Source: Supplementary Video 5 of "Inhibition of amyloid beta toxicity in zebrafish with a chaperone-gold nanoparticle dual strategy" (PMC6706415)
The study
The authors inject human amyloid beta peptide into the brain ventricle of zebrafish larvae and test what gold nanoparticles coated with the milk protein beta-casein, delivered into the bloodstream, do to its effects.

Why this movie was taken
It documents the intracardiac injection method. Larvae are AB wild-type, 5 days old, anaesthetised with tricaine and positioned on a 1% agarose plate. A fine glass capillary needle on a pneumatic picopump (20 psi) delivers 5 nL; the standard nanoparticle dose is 3 ng gold with 4.5 ng casein. The text cites the video for both casein alone and casein-coated nanoparticles; the authors' reply to reviewers mentions the nanoparticles, so the exact fluid injected is not certain. Single panel, apparently ordinary transmitted-light colour video; no fluorescent marker is stated. No clock, frame interval or scale bar is given.

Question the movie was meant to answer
How is the injection into the heart carried out, and what can be seen of the needle, the injected fluid and the larva during it?

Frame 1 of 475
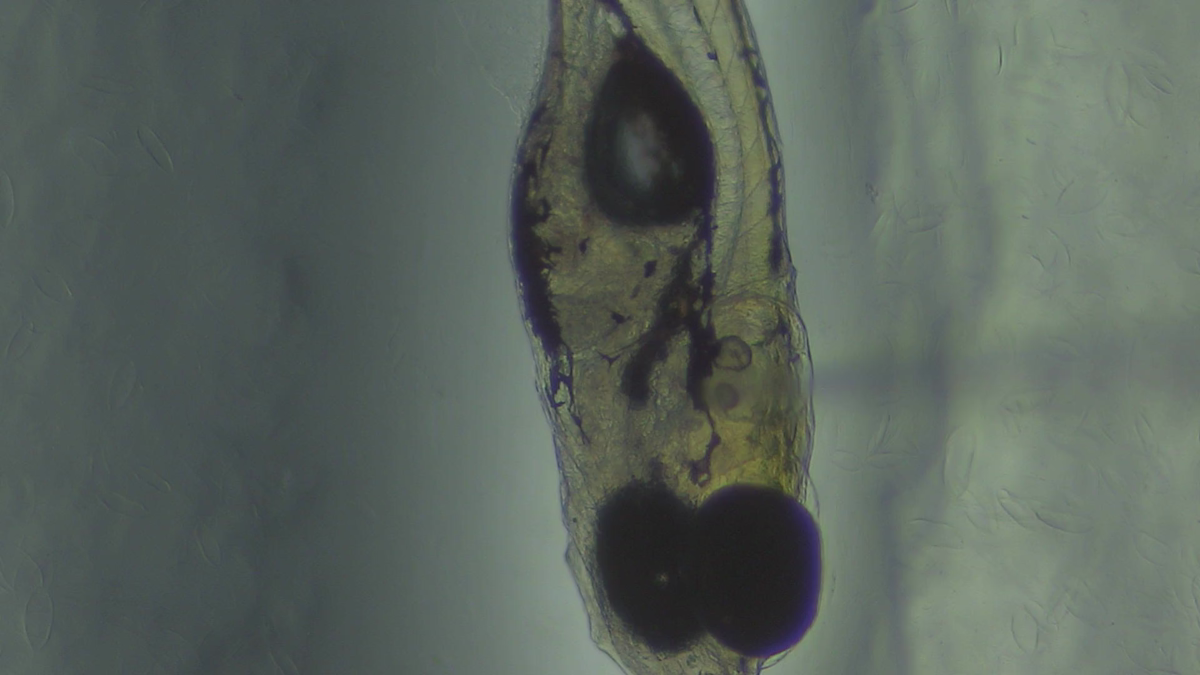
The system is the closed circulation of a living 5-day-old zebrafish larva, which at this age is driven by a two-chambered heart beneath the throat, just behind the head. Blood enters the atrium, passes to the ventricle and is pumped through the outflow tract and gill arches to the head and trunk. Fluid placed in this stream should therefore be spread by the heartbeat itself. In the study, this route is meant to carry casein-coated gold toward the brain, where amyloid beta was injected; this movie tests only the delivery.

The larva is intact and lies on its side, slightly rolled so that both pigmented eyes show. Otoliths in the ear, the notochord and oblique muscle-segment boundaries mark its dorsal side. The gas-filled swim bladder looks dark because it refracts light away, and a teardrop-shaped, inflated bladder fits normal development. Melanophores line the belly and the back. The heart probably lies in the translucent ventral tissue between the eyes and the heavily pigmented belly, but its chambers are not distinct here. One still cannot show beating, flow or the depth of anaesthesia. No needle tip is in focus at the heart and no injected fluid is evident, so this appears to be the pre-injection state.

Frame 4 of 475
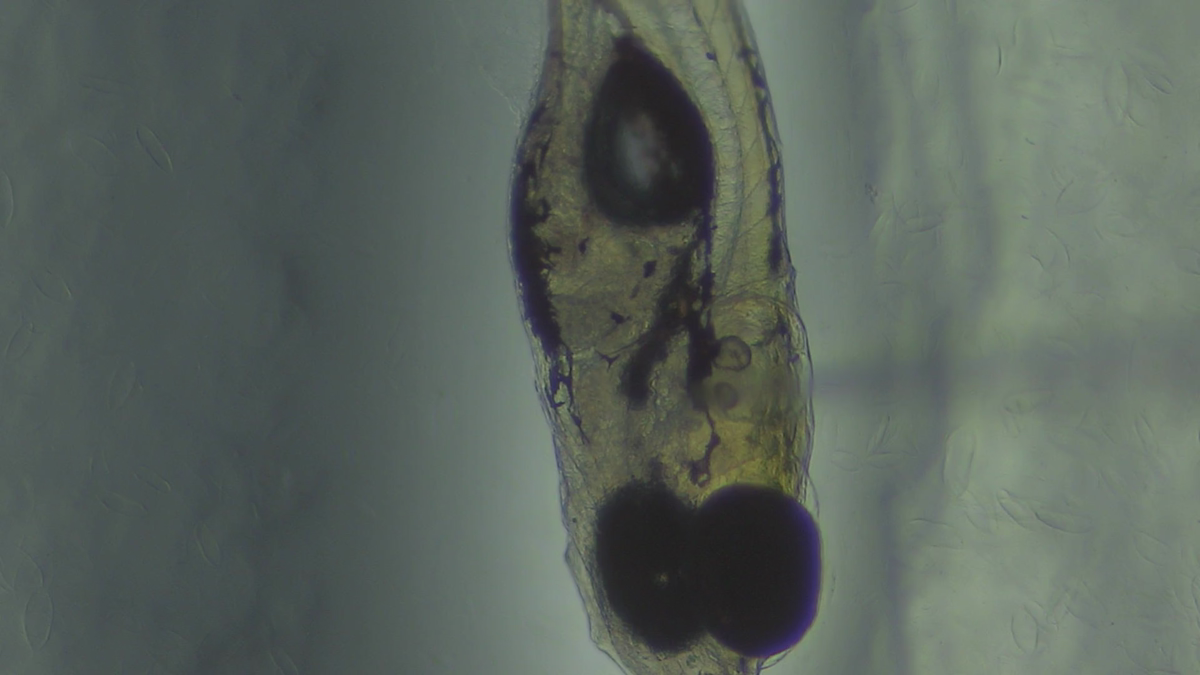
The larva stays still and intact over these four frames, with no sign that its circulation has yet received any fluid. The eyes, otoliths, swim bladder and belly melanophores keep their positions, with no trunk bend or eye turn. This is compatible with tricaine anaesthesia, which blocks voltage-gated sodium channels and so suppresses nerve-driven muscle activity, but such a brief stillness cannot prove it.

The heart probably lies just headward of the thin oblique boundary across the ventral body, which may mark the back of the pericardial cavity. No clear chamber contraction can be followed there. That does not suggest cardiac arrest: if this plays near video rate, the interval is shorter than one beat, as larvae of this age usually beat about two to three times per second.

A blurred, stationary band meeting the back of the head near the ear could be the capillary held out of focus. No puncture is visible.

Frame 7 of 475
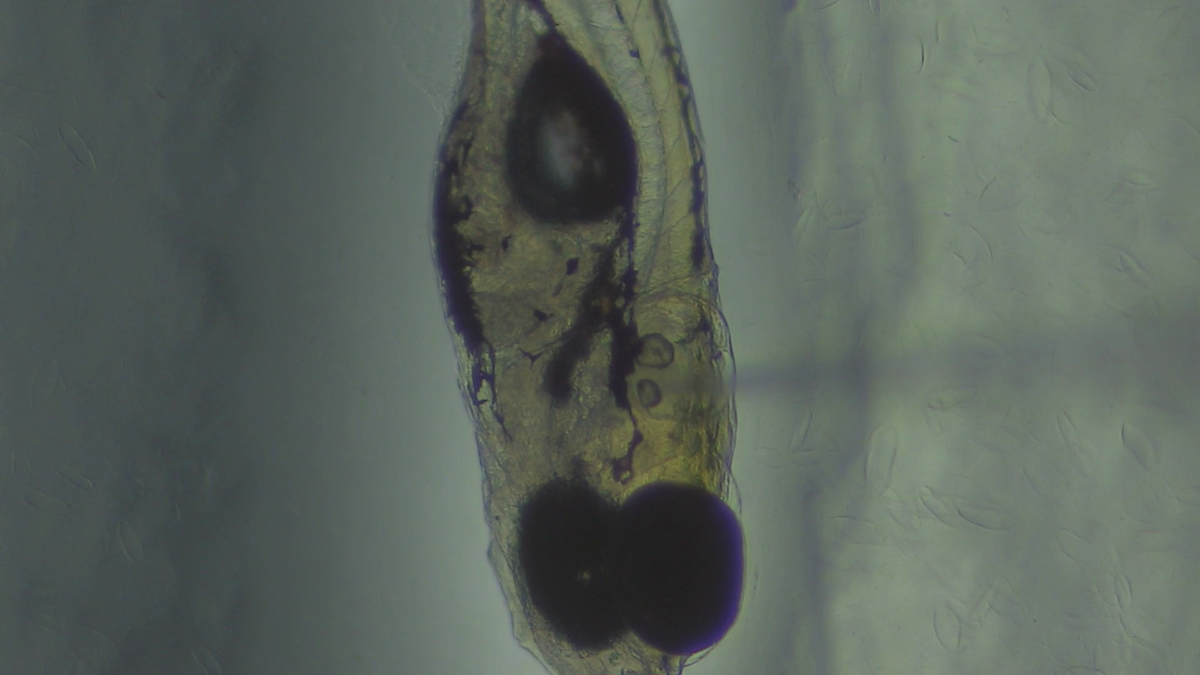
The larva is being carried passively, not swimming, and its circulation still shows no sign of having received fluid. Its eyes, ear, swim bladder and melanophores shift together toward the belly side by about a quarter of its body width, and marks in the agarose move by the same amount. The trunk does not bend, as it would if muscle contracted, so the operator probably slid the plate. The larva makes no visible escape response to the jolt, which fits tricaine anaesthesia but cannot prove it.

The blurred band now looks more like the capillary. Its hazy end covered the front otolith before and now lies nearer the dorsal edge of the head, roughly where it was in the field, as if the larva moved beneath a fixed needle. The otolith's sharper outline therefore reflects uncovering, not a change in the ear. The tip still lies out of focus and dorsal, away from the presumed heart, and neither puncture nor heartbeat can be resolved.

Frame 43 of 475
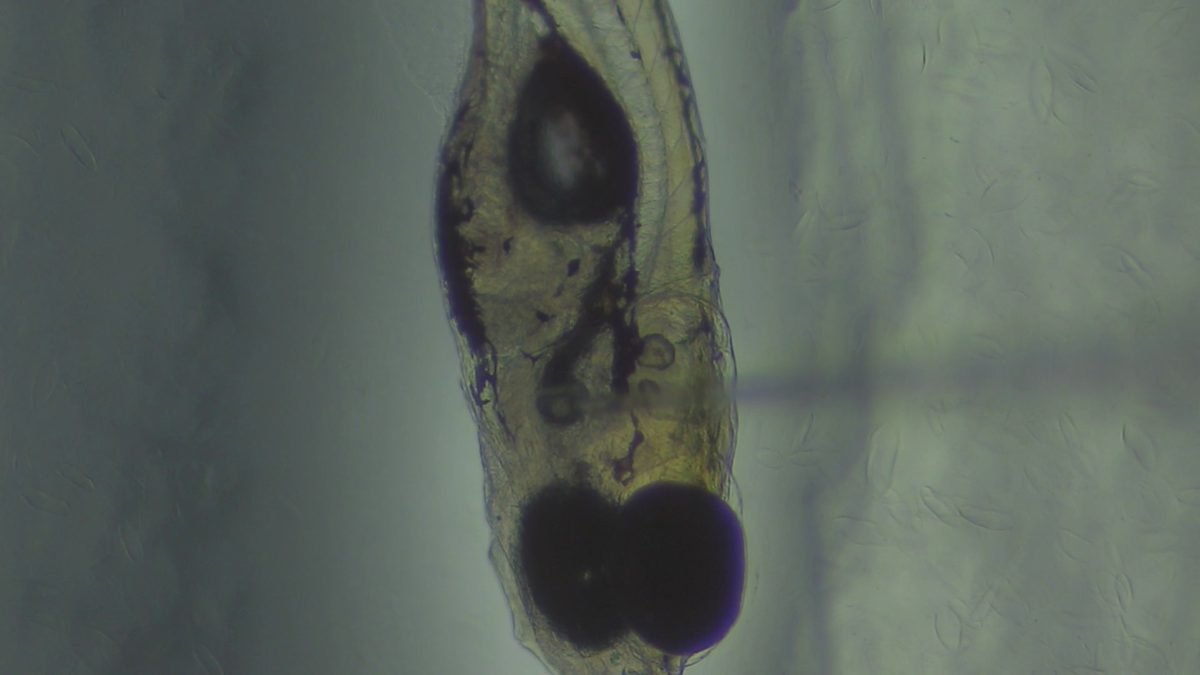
The larva's circulation is still closed, because the capillary is probably passing over the head rather than through it. Earlier notes treated the band as only a possible capillary, but its independent movement now identifies it. It wavers beside the ear, then advances from the dorsal side toward the belly, veiling the front otolith and reaching the lower end of a melanophore stripe. The skin does not dent at the dorsal edge and the ear is not displaced, as a puncture there would probably cause.

The hazy ring that appears near this stripe travels with the capillary, so it is probably its out-of-focus tip or a droplet hanging from it, not a heart chamber or spreading pigment. No fluid visibly enters the tissue. The operator is probably bringing the tip toward the heart, which should lie farther ventrally.

The eyes and trunk stay still during the approach, consistent with anaesthesia, though without contact this hardly tests it. Heartbeat remains unresolved.

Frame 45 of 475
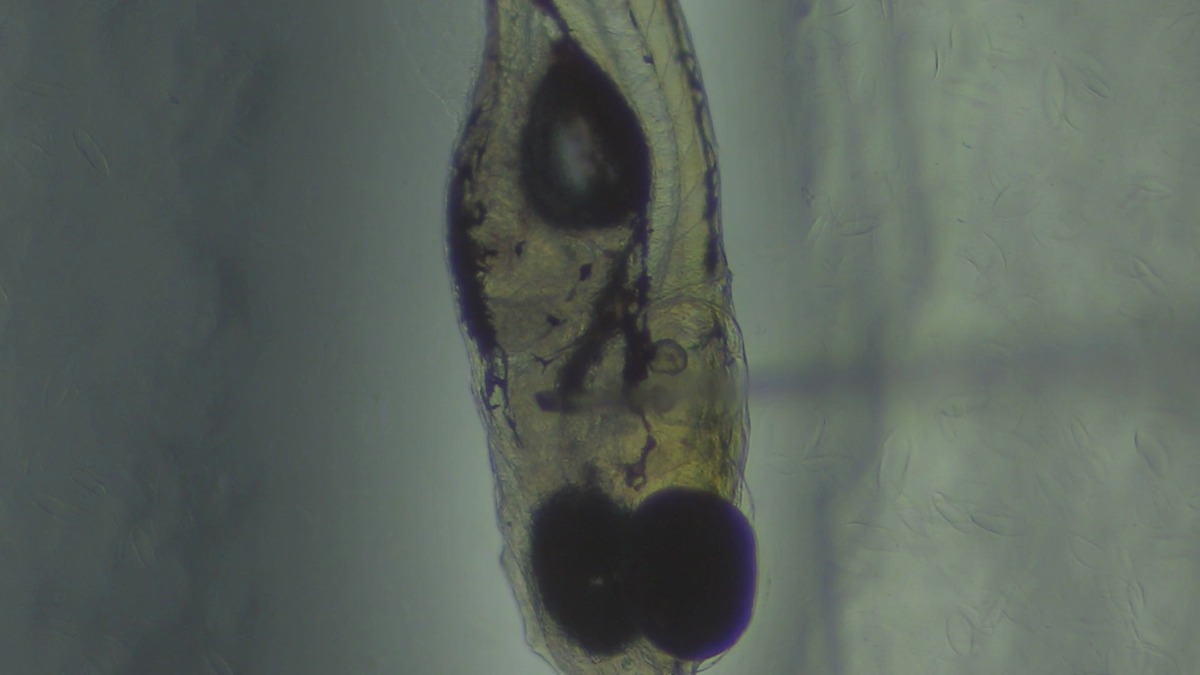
The capillary now appears to have met the larva's wet surface rather than its bloodstream. The hazy ring at its end disappears within a single frame, leaving a compact dark tip at the end of the shaft. That abruptness favours a droplet or air-water meniscus around the tip, which would collapse if it touched the water film over the skin; a small refocusing of the tip could look similar. The nearby melanophores keep their shape, so the change is not pigment spreading in the tissue.

The tip lies just beyond the lower end of the melanophore stripe, headward of the oblique boundary, and so closer to the presumed pericardial region. The skin and otolith do not deform, and no fluid is seen entering tissue, so puncture is not evident.

The larva and the agarose marks shift slightly together, without a trunk bend, so this is again passive carriage. Even if the tip has touched down, no startle follows, but two frames are too brief to judge anaesthesia.

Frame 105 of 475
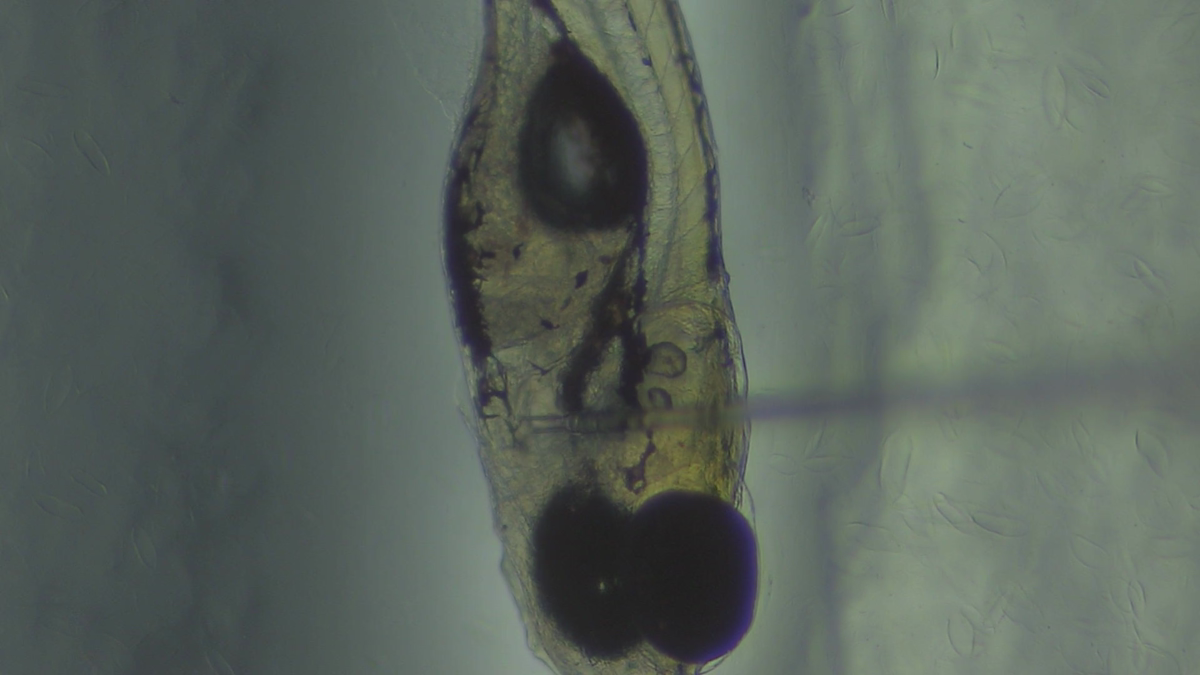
The larva's pericardial region is now being reached by the capillary, though entry into the heart or bloodstream is not yet evident. Over these 60 frames the shaft draws toward the head and sharpens, and its fine tapered end extends ventrally past the melanophore stripe, nearly to the pigment cells at the belly edge. The heart should lie beneath this translucent tissue. A paler, rounded area beside the tip at the end could be part of the pericardial cavity or skin pressed by the glass.

The ventral pigment cells shift slightly relative to the eyes, suggesting light pressure, but no clear dent or release marks a puncture. No injected fluid spreads visibly.

The stripe's hooked end straightens as the glass moves off it, so the compact dark "tip" I described earlier was probably melanophore pigment distorted by the capillary. The front otolith reappears unchanged. The larva makes no trunk bend or eye turn during this longer approach, supporting anaesthesia, while its heartbeat remains unresolved.

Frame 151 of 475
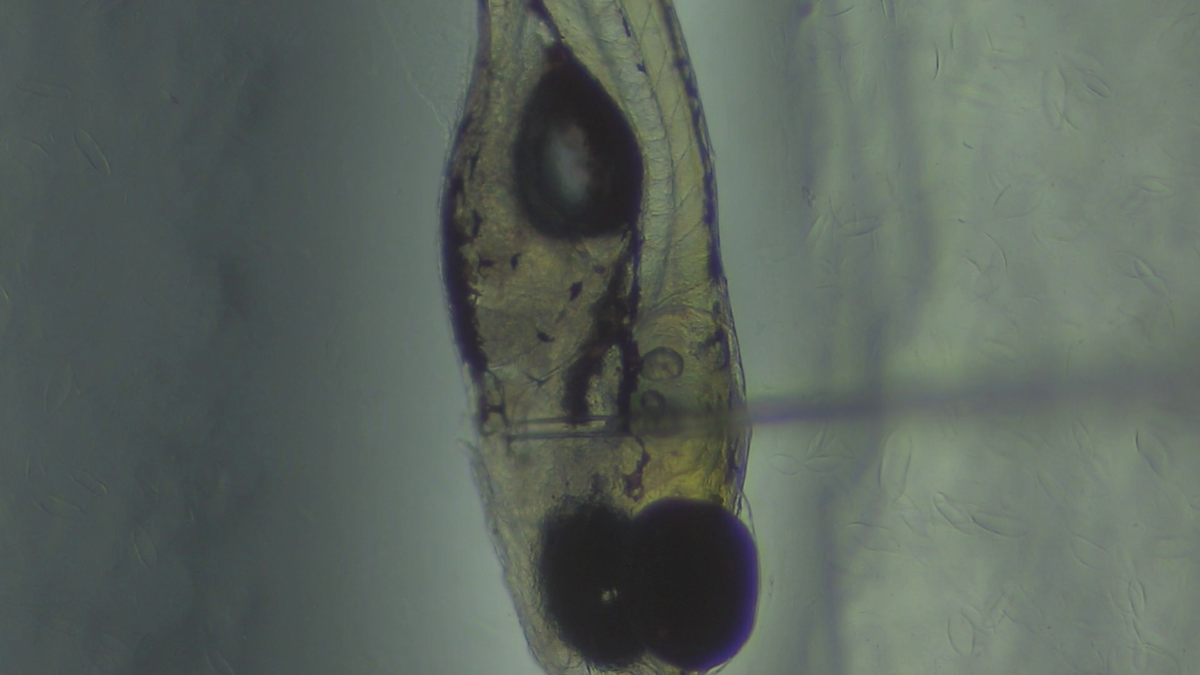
The larva's body wall is now being loaded by the capillary, which presses into the tissue over the presumed pericardial region. The agarose marks stay put while the belly melanophores, swim bladder and eyes shift slightly headward and the otoliths move less, so the body is being deformed and probably rolled rather than carried by the plate. Most of the change comes between about frames 120 and 128, then holds. The lower melanophore stripe changes shape along the shaft, as tissue pressed by the glass would.

A step also appears in the ventral outline near the glass. It is a thin edge joined to the throat on its head side and free toward the tail, so it could be skin crumpled by the needle or the margin of a normal thin structure, such as the gill cover or a fin, tilted into profile by the roll. No sudden recoil marks a puncture.

The tip, now sharper, lies beside the ventral pigment cells, near where the heart should be, but its depth is unclear. No fluid spreads and no blood leaks visibly. The lack of a trunk bend despite sustained pressure strengthens the case for effective anaesthesia. Heartbeat remains unresolved.

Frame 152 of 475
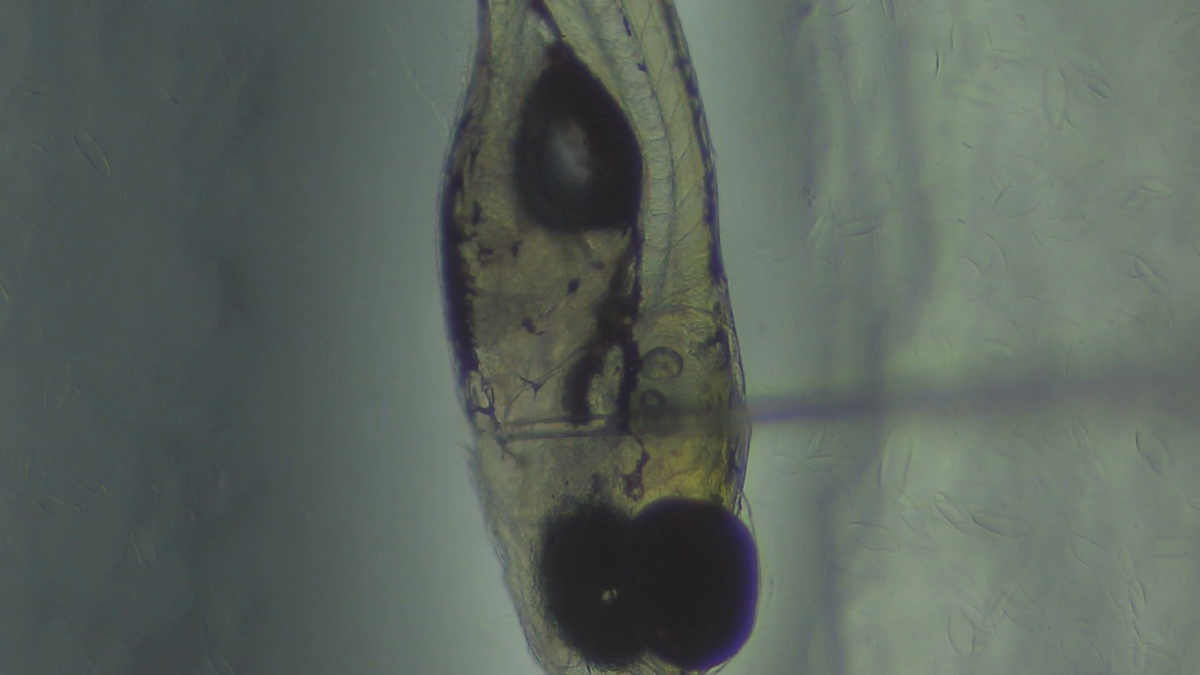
The larva's front belly swells abruptly in a single frame, the first good evidence that the pump has delivered a pulse of fluid through a tip already inside the body. Melanophores on either side of the oblique boundary move apart, the tailward ones toward the tail and the star-shaped one slightly headward. The ventral pigmented wall bulges outward, and the swim bladder is pushed tailward with a flattened front edge. The eyes, otoliths and notochord barely move, so this is neither plate motion nor muscle contraction.

Recoil of stretched skin as the glass breaks through could also shift tissue, but spreading from a local centre while the shaft stays nearly fixed favours injection. Puncture therefore probably occurred unnoticed during the earlier loading.

The swelling centres just tailward of the presumed heart, so fluid may be filling the venous inflow or leaking into spaces around the yolk and gut. No distinct coloured plume reveals the fluid or its route, and entry into the bloodstream remains unproven.

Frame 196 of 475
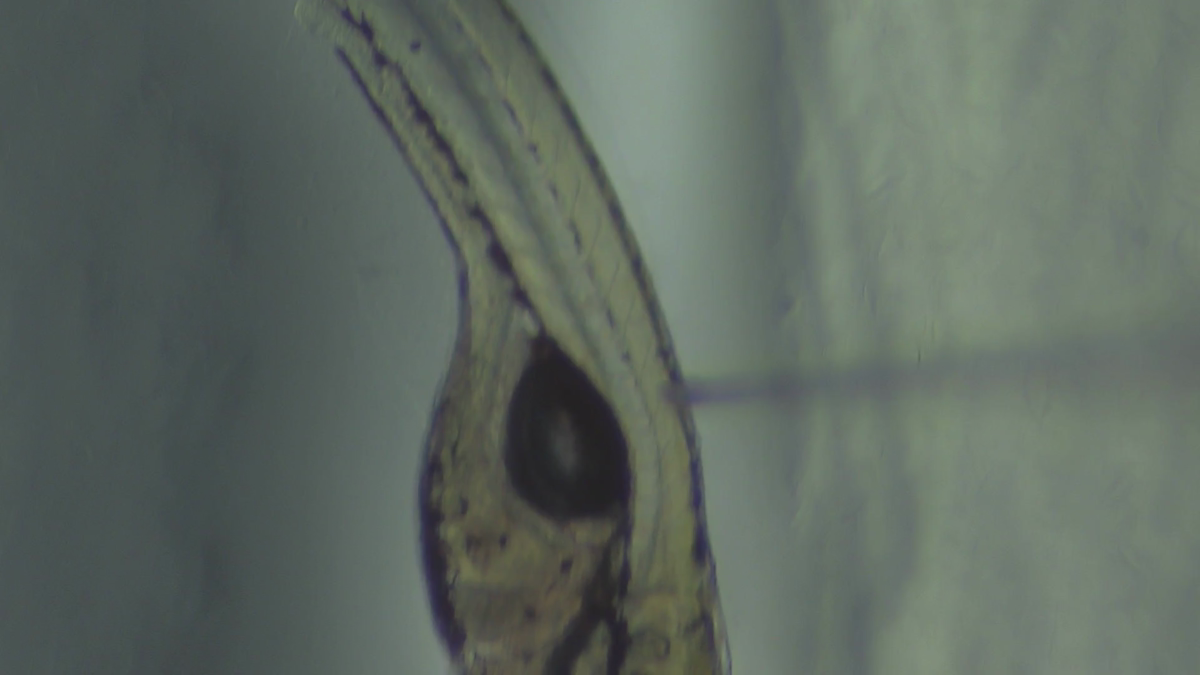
The larva receives a second, smaller push of fluid, its belly and pericardial tissues become tinted, and the capillary then releases its body wall. The tissues displaced by the first pulse relax over about ten frames. Then, between frames 162 and 164, with the shaft still seated, the front-belly melanophores jump tailward again about half as far and the swim bladder's front edge moves with them, before both relax. The eyes and trunk hardly move, so the pump has probably fired twice.

The tissue around the liver and gut turns slightly redder after the first pulse and more so after the second, and the tint reaches the throat near the tip. Trunk muscle and brain change little, so this is local colour rather than a lighting change. Colloidal gold absorbs green light, with a plasmon peak near 520 nm (PMC4987575), and would look red, whereas casein alone should not. The tint therefore probably shows injected nanoparticle fluid, though escaped or displaced blood cannot be excluded. Its diffuse spread around the organs favours at least partial leakage into body spaces; fluid diluted in the bloodstream might be too faint to see.

The glass starts to withdraw near frame 174, and its twin lines have left the ventral tissue by about frame 177. The lower melanophore stripe reopens into a forked shape and the swim bladder's flattened front rounds out, so the pressure has eased, but the tint remains. The thin flap on the throat also remains; it could be damaged skin or a normal membrane. By frame 196 the plate has carried the larva headward. Heartbeat and survival remain unresolved.

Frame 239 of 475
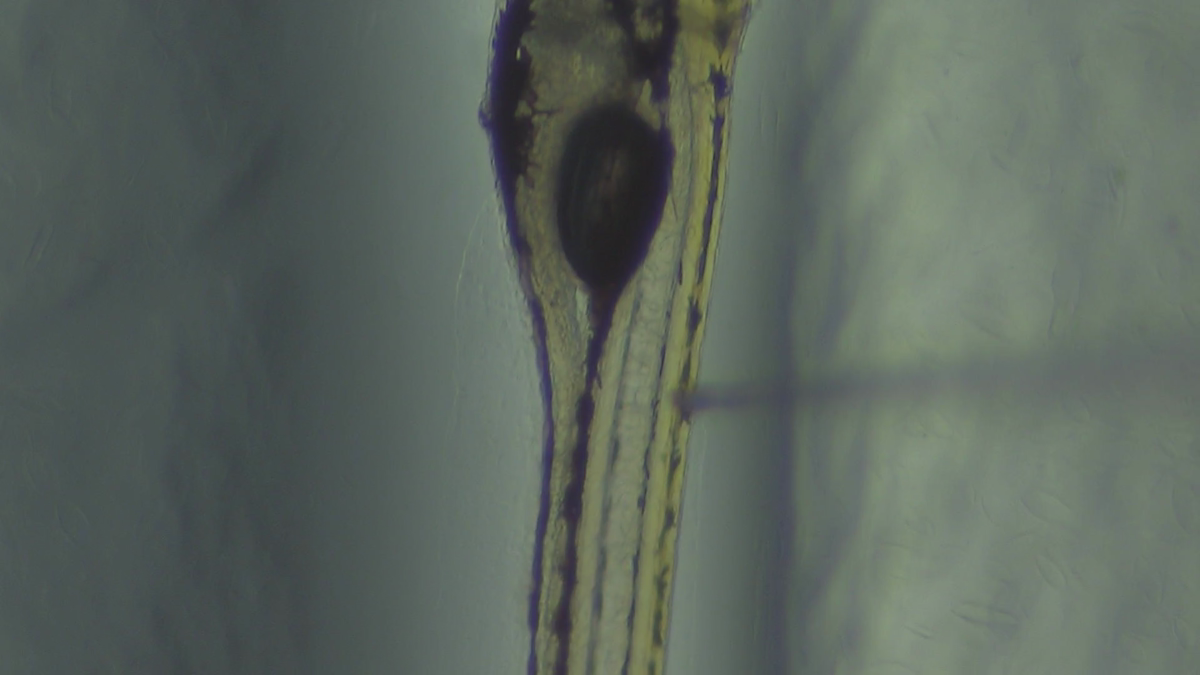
A second larva now replaces the injected one, so the first animal's response to the fluid can no longer be followed. The injected larva's curved trunk slides out past the capillary without visibly changing its bend, which fits a passive posture rather than muscle contraction. Near frame 210 a separate tail tip appears while that trunk is still in view, and by frame 239 this tail leads up to another inflated swim bladder. The operator is probably moving the plate along a row of anaesthetised larvae, and this one faces the opposite way.

The newcomer is straight, with a clear notochord, continuous melanophore stripes and a small projection at the belly edge that is probably the vent. Its trunk stays still as it is carried, consistent with tricaine. The blurred capillary overlies its back without denting the skin, so it is still above the animal, and no injection of this larva is evident. The first larva's heartbeat, survival and bloodstream delivery remain unproven.

